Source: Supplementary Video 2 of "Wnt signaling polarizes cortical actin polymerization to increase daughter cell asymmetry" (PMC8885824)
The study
The authors film Q.p neuroblasts dividing in living, anaesthetised first-stage (L1) C. elegans larvae, and ask how the two daughter cells come to differ. QL.p is the Q.p cell on the left side of the animal, QR.p the one on the right.

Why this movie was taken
It is part of the basic description of Q.p division, with no mutation or treatment mentioned. It follows non-muscle myosin II, tagged as NMY-2::GFP (green), in QL.p; a companion movie shows QR.p. The caption does not explain magenta; in the paper's similar images it is mCherry on the plasma membrane and on histone (chromosomes), so probably the same here. Other magenta cells in the field are not labelled; similar figures mark neighbouring Q cells. Single panel, spinning-disk confocal, one frame every 30 s, printed clock 0.0 to 4.0 min. No scale bar is visible in the frames supplied; anterior and posterior are not labelled on them.

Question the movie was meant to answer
Where is myosin II in the QL.p cell as it divides, and does its distribution change over time?

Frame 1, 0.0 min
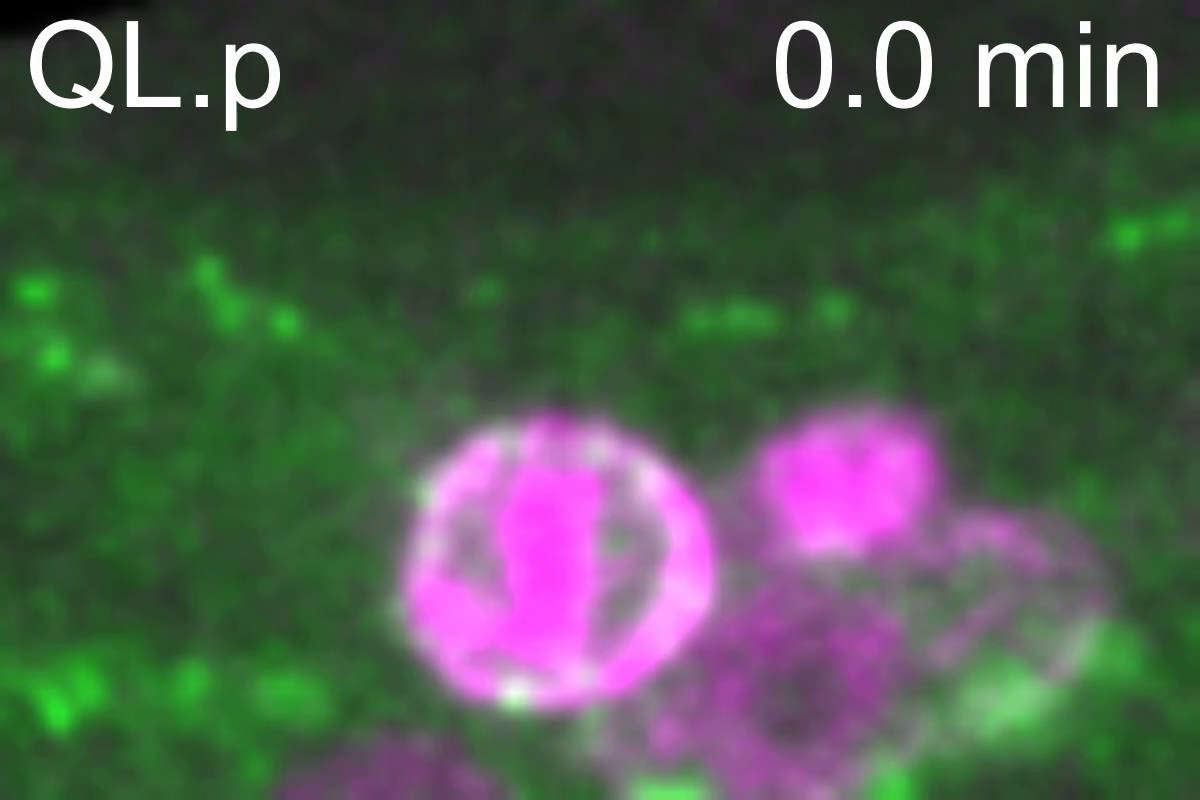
QL.p is a neuroblast on the left side of the L1 larva that divides once into two unequal sisters. From earlier lineage work, the larger, anterior Q.pa goes on to make two neurons, while the smaller, posterior Q.pp dies by apoptosis. Non-muscle myosin II pulls on cortical actin. Spread around the cortex it sets surface tension, and gathered at the equator it closes the cytokinetic ring; enriched at one pole, it could also squeeze that side smaller. In the sister lineage, Q.a is reported to use such polar myosin, whereas Q.p has been linked to spindle displacement. Following NMY-2::GFP here tests where QL.p places its motor, and when.

QL.p is now in metaphase, or very close to it: its chromosomes, probably marked by histone mCherry, form a compact plate across the middle of a rounded cell, with no furrow and no separated chromatid sets. Rounding fits a cortex under fairly even tension. NMY-2 sits in patches around the cortex, overlapping the membrane marker, with a brighter focus near one end of the plate but no clear enrichment over either future pole. The plate lies near the cell centre, so no size asymmetry is evident yet. The neighbouring marked cells are probably other Q descendants.

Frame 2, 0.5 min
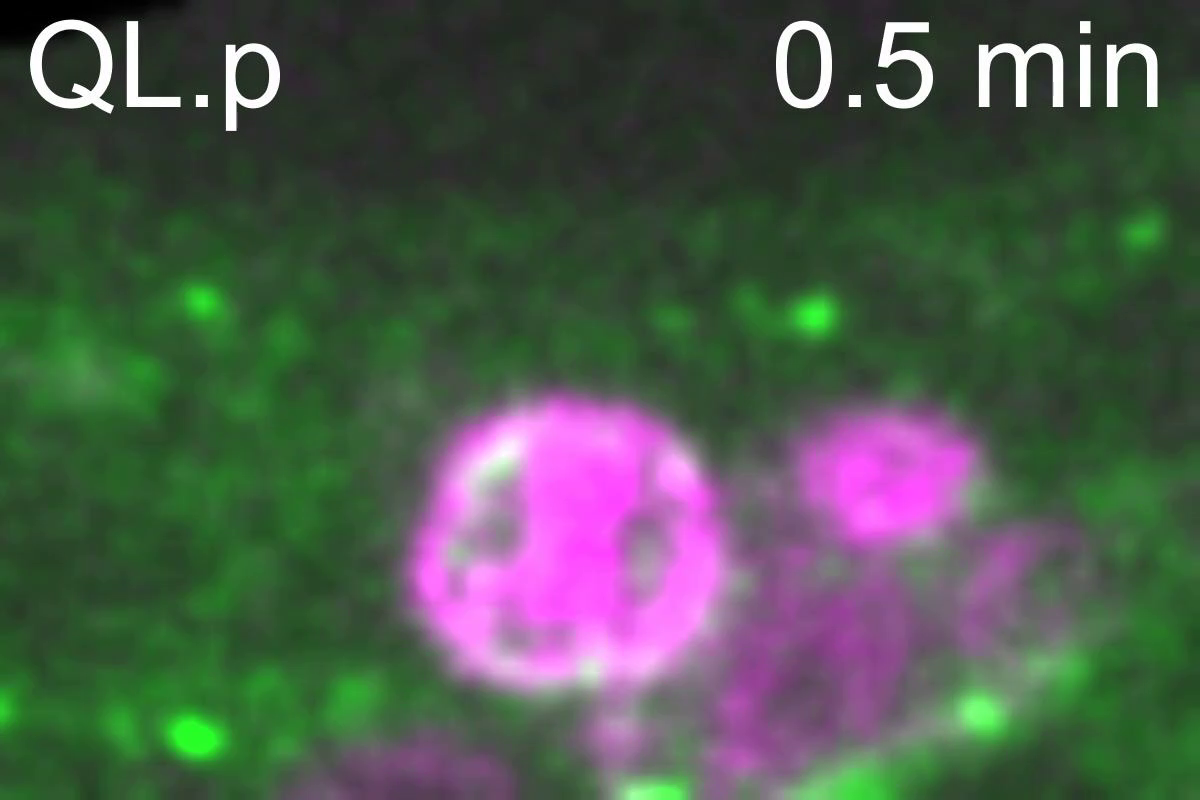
QL.p is still holding before cytokinesis. The cell stays round, the chromosomes form a single central mass, and no furrow has started at either end of the plate. The plate keeps its width across the middle but now flares at one end. The chromatids could be just starting to part there, but with no gap between two sets, a tilted plate or a slightly different focal plane would look the same.

NMY-2 remains patchy around the cortex. One patch now stands out on the shoulder of the cell between the plate and one future pole, and a small focus again sits near one end of the plate, though not at the same spot as before. Cortical myosin elsewhere, in the one-cell embryo for example, gathers into foci that pulse about every 30 s (PMC5354522), so a single shoulder patch seen at one time point could be turnover rather than polarization. Neither half of the cell has shrunk, so there is still no sign of myosin squeezing one side.

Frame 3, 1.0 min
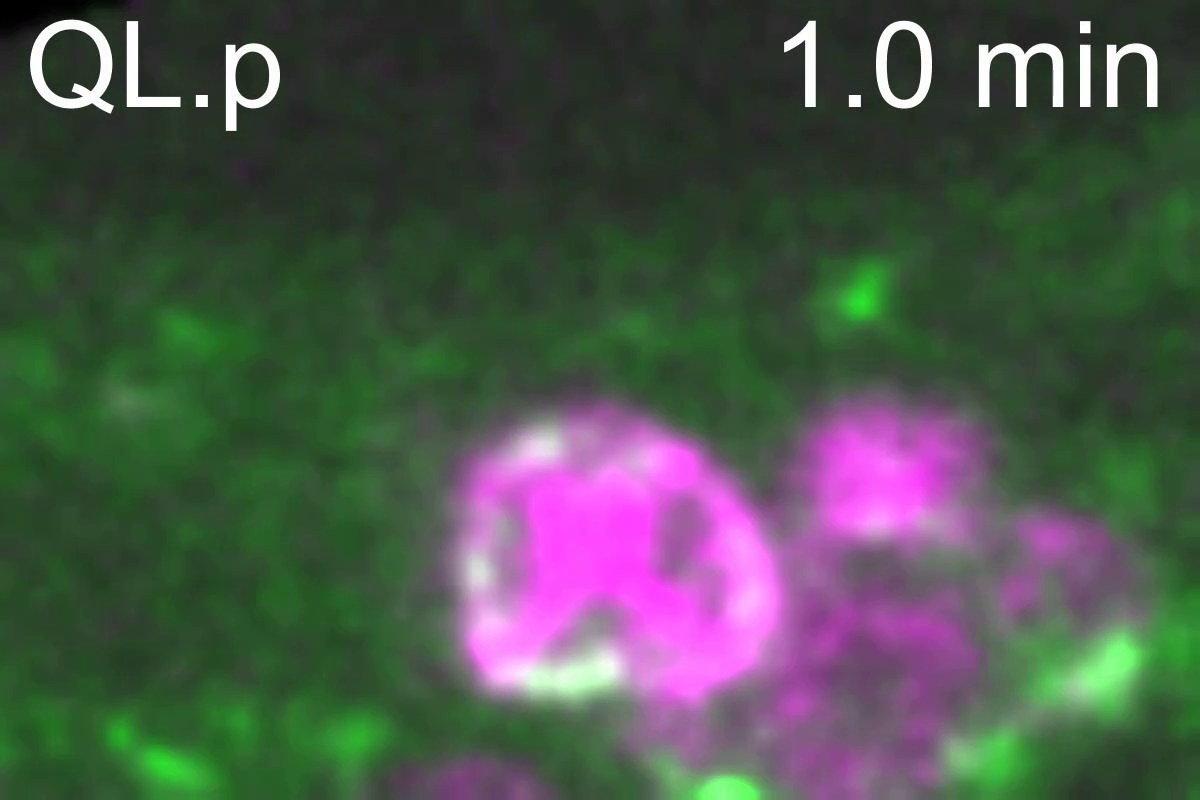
QL.p has probably entered anaphase. Its chromosome mass has widened and now forks at one end, as expected if sister chromatids are parting there first or the plate is tilted through the optical section. The two sets still look joined elsewhere, so separation is incomplete.

Near the forked end, NMY-2 now forms a bright stretch of cortex, the strongest in the cell. In other animal cells the anaphase spindle activates RhoA at the equator, which recruits and activates myosin, so this may be the start of the contractile ring, beginning on one side. Yet the stretch is not centred on the division plane: most of it lies in the half that carried the earlier shoulder patch, so part of it may belong to that half's cortex rather than to the ring. The cortex there has flattened but not clearly furrowed, and the cell has lost its round outline, suggesting uneven tension.

NMY-2 also marks the shoulder and pole of that same half, about twice as strongly as the opposite pole. That weakens my turnover reading, though one frame cannot establish polarity. The opposite half bulges slightly, but unequal daughter size is not yet established.

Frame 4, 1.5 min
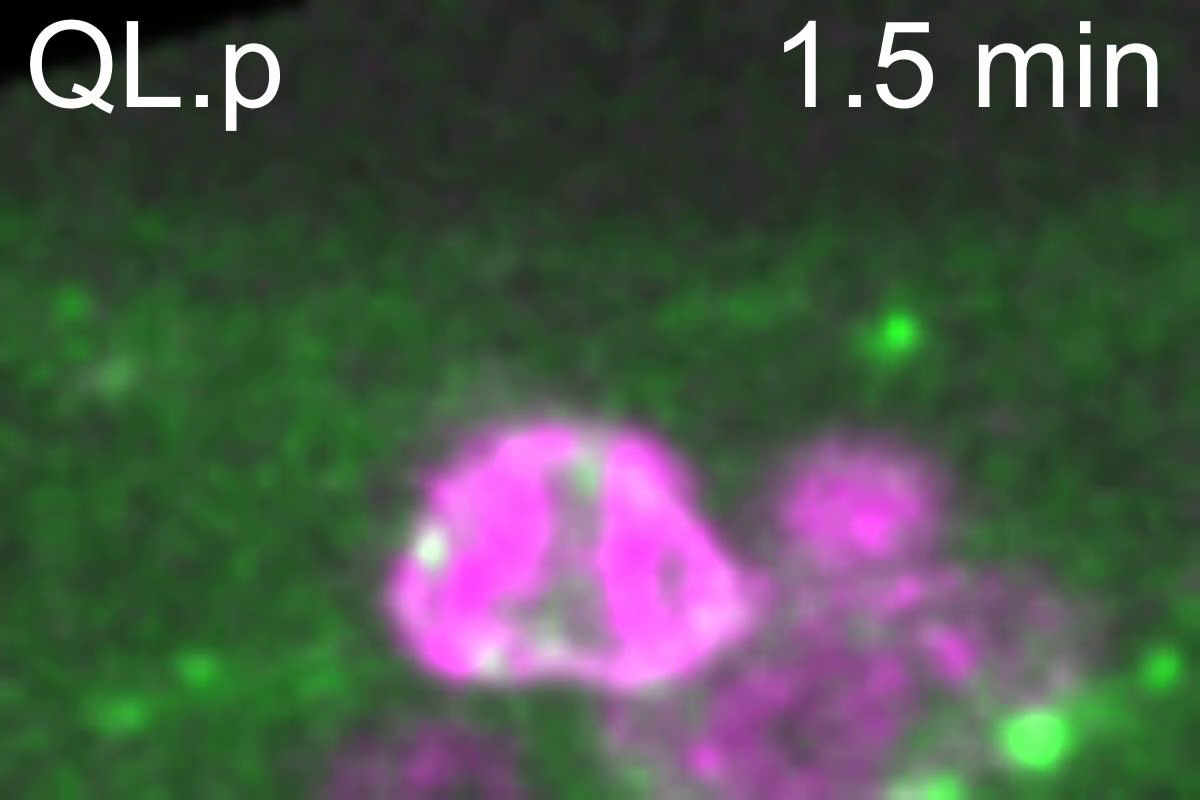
QL.p is now clearly in anaphase: two chromatid sets lie apart, with a chromosome-free gap running right across the cell, so the fork seen half a minute ago was indeed separation under way. Each set has moved out toward its own pole, and the cell has lengthened along the division axis, probably as the spindle elongates and pushes or pulls the poles apart.

NMY-2 now lies at both ends of the gap, as expected where an optical section cuts a forming contractile ring. The equator is only slightly indented, so constriction is just beginning. The strong stretch on one side has dimmed and broken into smaller foci, through remodelling or a small focal shift.

The shoulder patch has gone, leaving one bright spot near that pole, so sustained polar enrichment looks less likely. The gap sits near mid-cell and the halves are similar in size, so neither polar squeezing nor spindle displacement has produced an obvious asymmetry in this plane.

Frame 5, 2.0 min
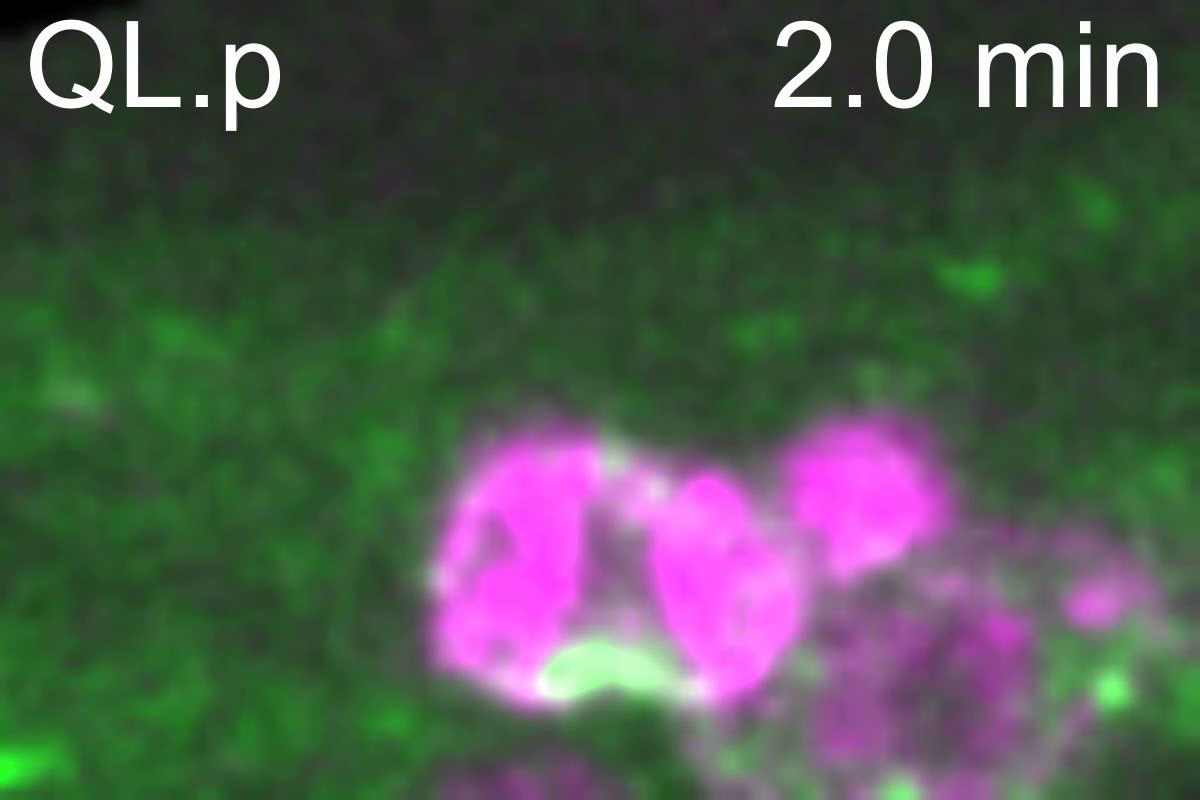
QL.p has begun cytokinesis in earnest, with its myosin now committed to the equator. NMY-2 has gathered into a thick, continuous band along one side of the gap between the chromatid sets, where there were only small foci half a minute ago, and the cortex under that band now curves inward. The opposite side has also indented but carries only weaker foci, so the contractile ring looks lopsided in this plane. In the *C. elegans* zygote, ring closure is likewise often off-centre, with more contractile material on one side; a tilted ring could look similar.

The chromatid sets have moved further apart, probably as the anaphase spindle elongates and its midzone sustains RhoA activity at the equator.

The bright polar spot has faded, and neither pole is enriched. The half that carried it now looks slightly larger, the reverse of what local squeezing would produce, though the difference is too small to establish sister size.

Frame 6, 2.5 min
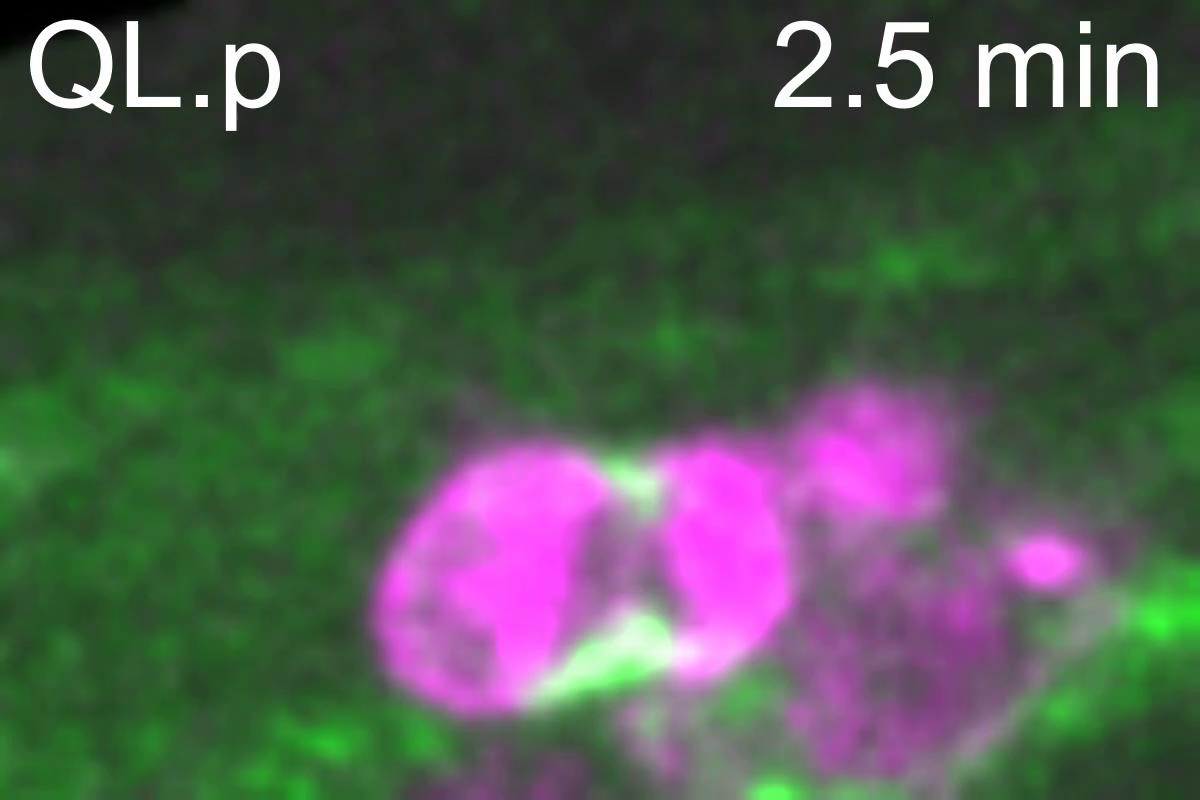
QL.p is now closing its contractile ring from both sides, and the two future daughters have become visibly unequal. NMY-2 on the weaker side has consolidated from scattered foci into a compact patch at the furrow. The thick band opposite has pushed further inward, so the ring remains lopsided but is now active at both cut edges.

The half that was slightly larger has extended outward at its pole, opening chromosome-poor cytoplasm behind its chromatid set. Its section has grown by about a quarter in half a minute while the other half's fell by about a tenth, taking the ratio of section areas from about 1.1 to 1.6. In the smaller half, chromatin fills most of a narrower compartment. The larger half is probably the future Q.pa, though the frames do not mark anterior.

Neither pole is enriched for NMY-2, and both have lost some of it. The band straddles the furrow, trailing along the flanks of both halves, which argues against strong squeezing by myosin at the smaller pole. The furrow still lies midway between the chromatid sets, and the early furrow split the cell nearly equally. The size difference here therefore looks more like late expansion of one half than a cleavage plane misplaced from the start. Cytoplasm displaced by the ring, a softer cortex or actin-driven protrusion at the expanding pole could each contribute. The companion actin movie of QL.p shows F-actin rich over the cortex of the half that becomes larger. One optical section cannot give true volumes.

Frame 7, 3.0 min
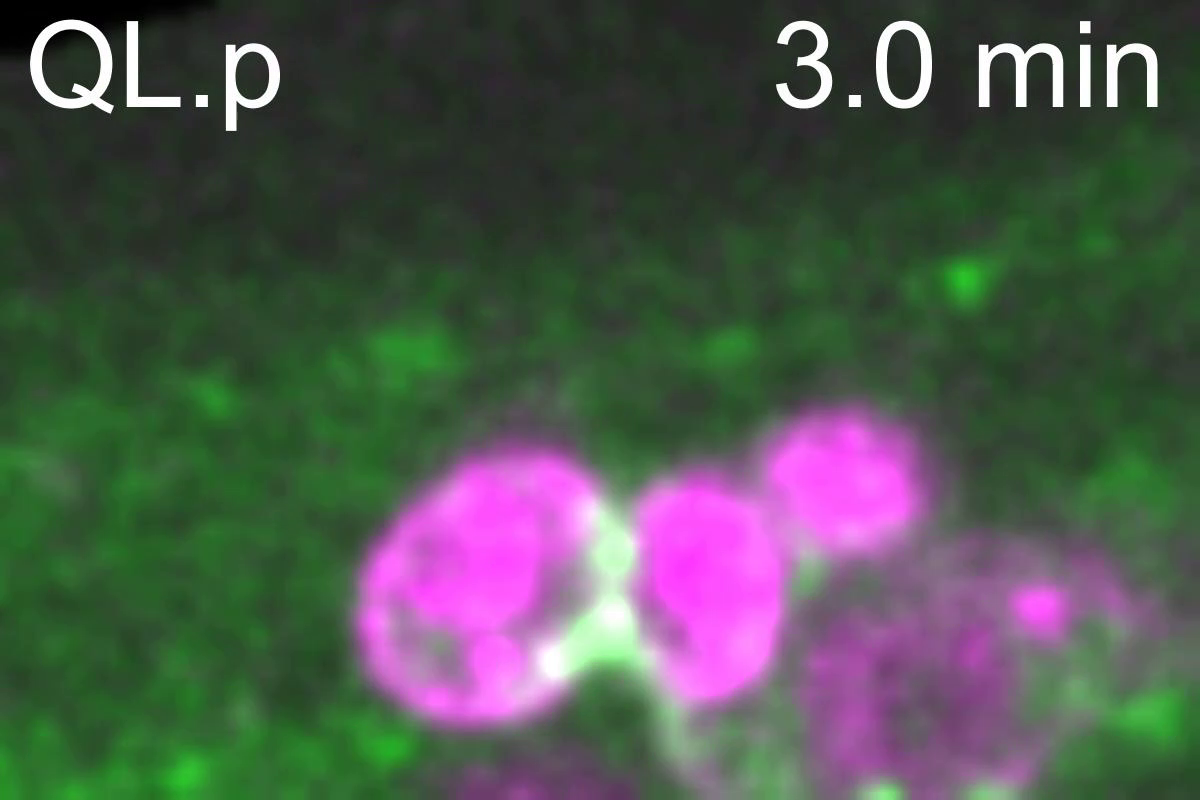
QL.p has nearly finished ingression, and its contractile ring has collapsed to a narrow neck between the two daughters. The NMY-2 accumulations that faced each other across an open gap half a minute ago now meet. The weaker side travelled further this time, so the ring ends near the middle of the cell and its earlier lopsidedness was largely temporary. As the ring shrinks, its myosin is probably packed into a smaller perimeter, though the remaining cytoplasmic link is too thin to resolve and abscission is not shown.

The larger daughter's chromatin has moved back from the furrow and rounded up, leaving cytoplasm on both sides, while chromatin still nearly fills the smaller daughter. The size difference holds at about 1.7 to 1 in section area, so most of it arose in the previous half minute, when the larger half extended. NMY-2 spreads from the neck along the larger daughter's inner face. Both outer poles remain unenriched, which still argues against polar squeezing. A faint spot lies where the smaller daughter meets its round neighbour, and it could belong to either cell.

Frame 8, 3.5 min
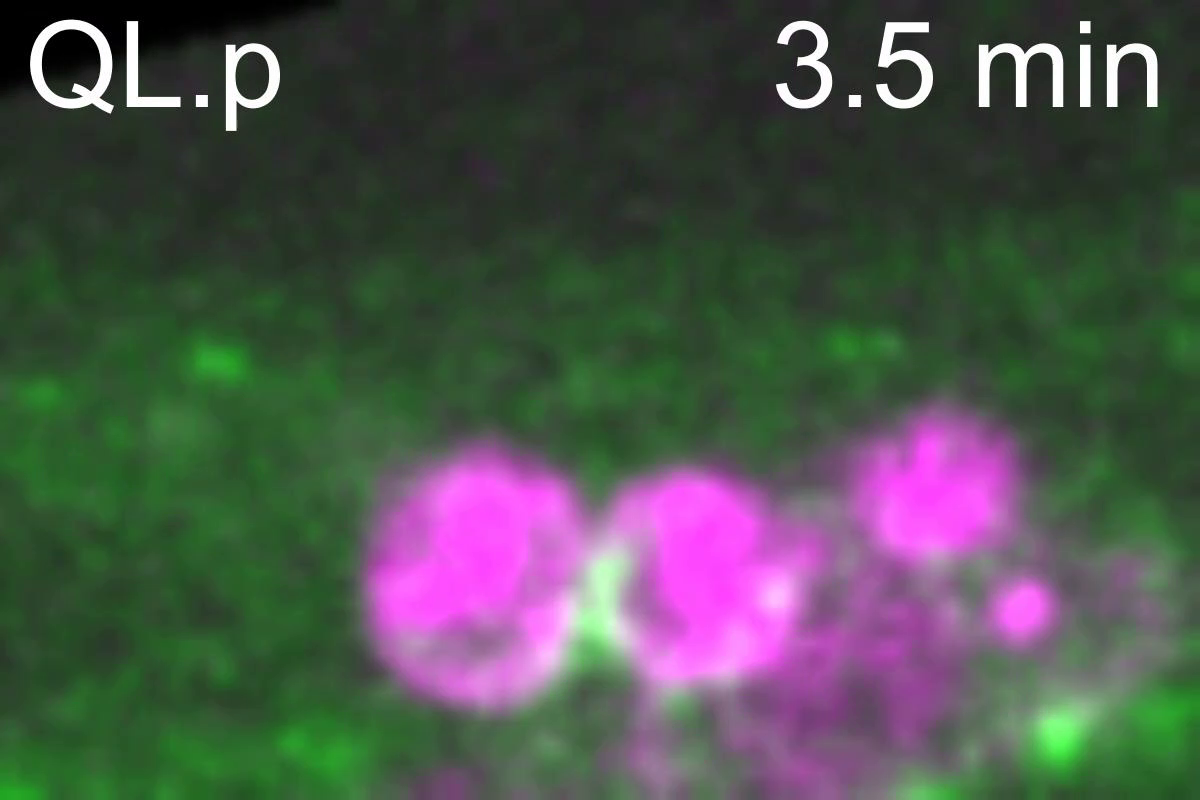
QL.p has moved from ring constriction into late cytokinesis: both daughters now have rounded outlines, separated by a cleft with only a small contact zone. The paired NMY-2 foci have merged into one weaker strip in the cleft, between the two inner faces, with about half the signal of half a minute ago. The ring has probably closed or nearly closed and begun losing myosin, though defocus could also dim it. The strip still spans about two fifths of the metaphase cell's diameter, so it probably includes the cortex lining the cleft rather than a midbody alone, and abscission cannot be judged.

The smaller daughter has gone from a narrow oval to nearly round, with chromatin-poor cytoplasm now visible beside the cleft, as expected when furrow tension relaxes. It remains smaller, but the ratio of section areas has dropped from about 1.7 to between 1.1 and 1.2, mainly because the larger daughter's section shrank by about a fifth. Cytoplasm could return through a bridge that is still open, but the neck was already narrow and the round neighbour has also moved away. A changed focal plane is therefore more likely, and this frame alone cannot revise the true size difference.

A bright spot, possibly NMY-2, lies on the smaller daughter's outer side, near where a fainter one sat beside the neighbour's contact. It could be the same structure. One spot after furrow closure is not polar enrichment and comes too late to have set daughter size.

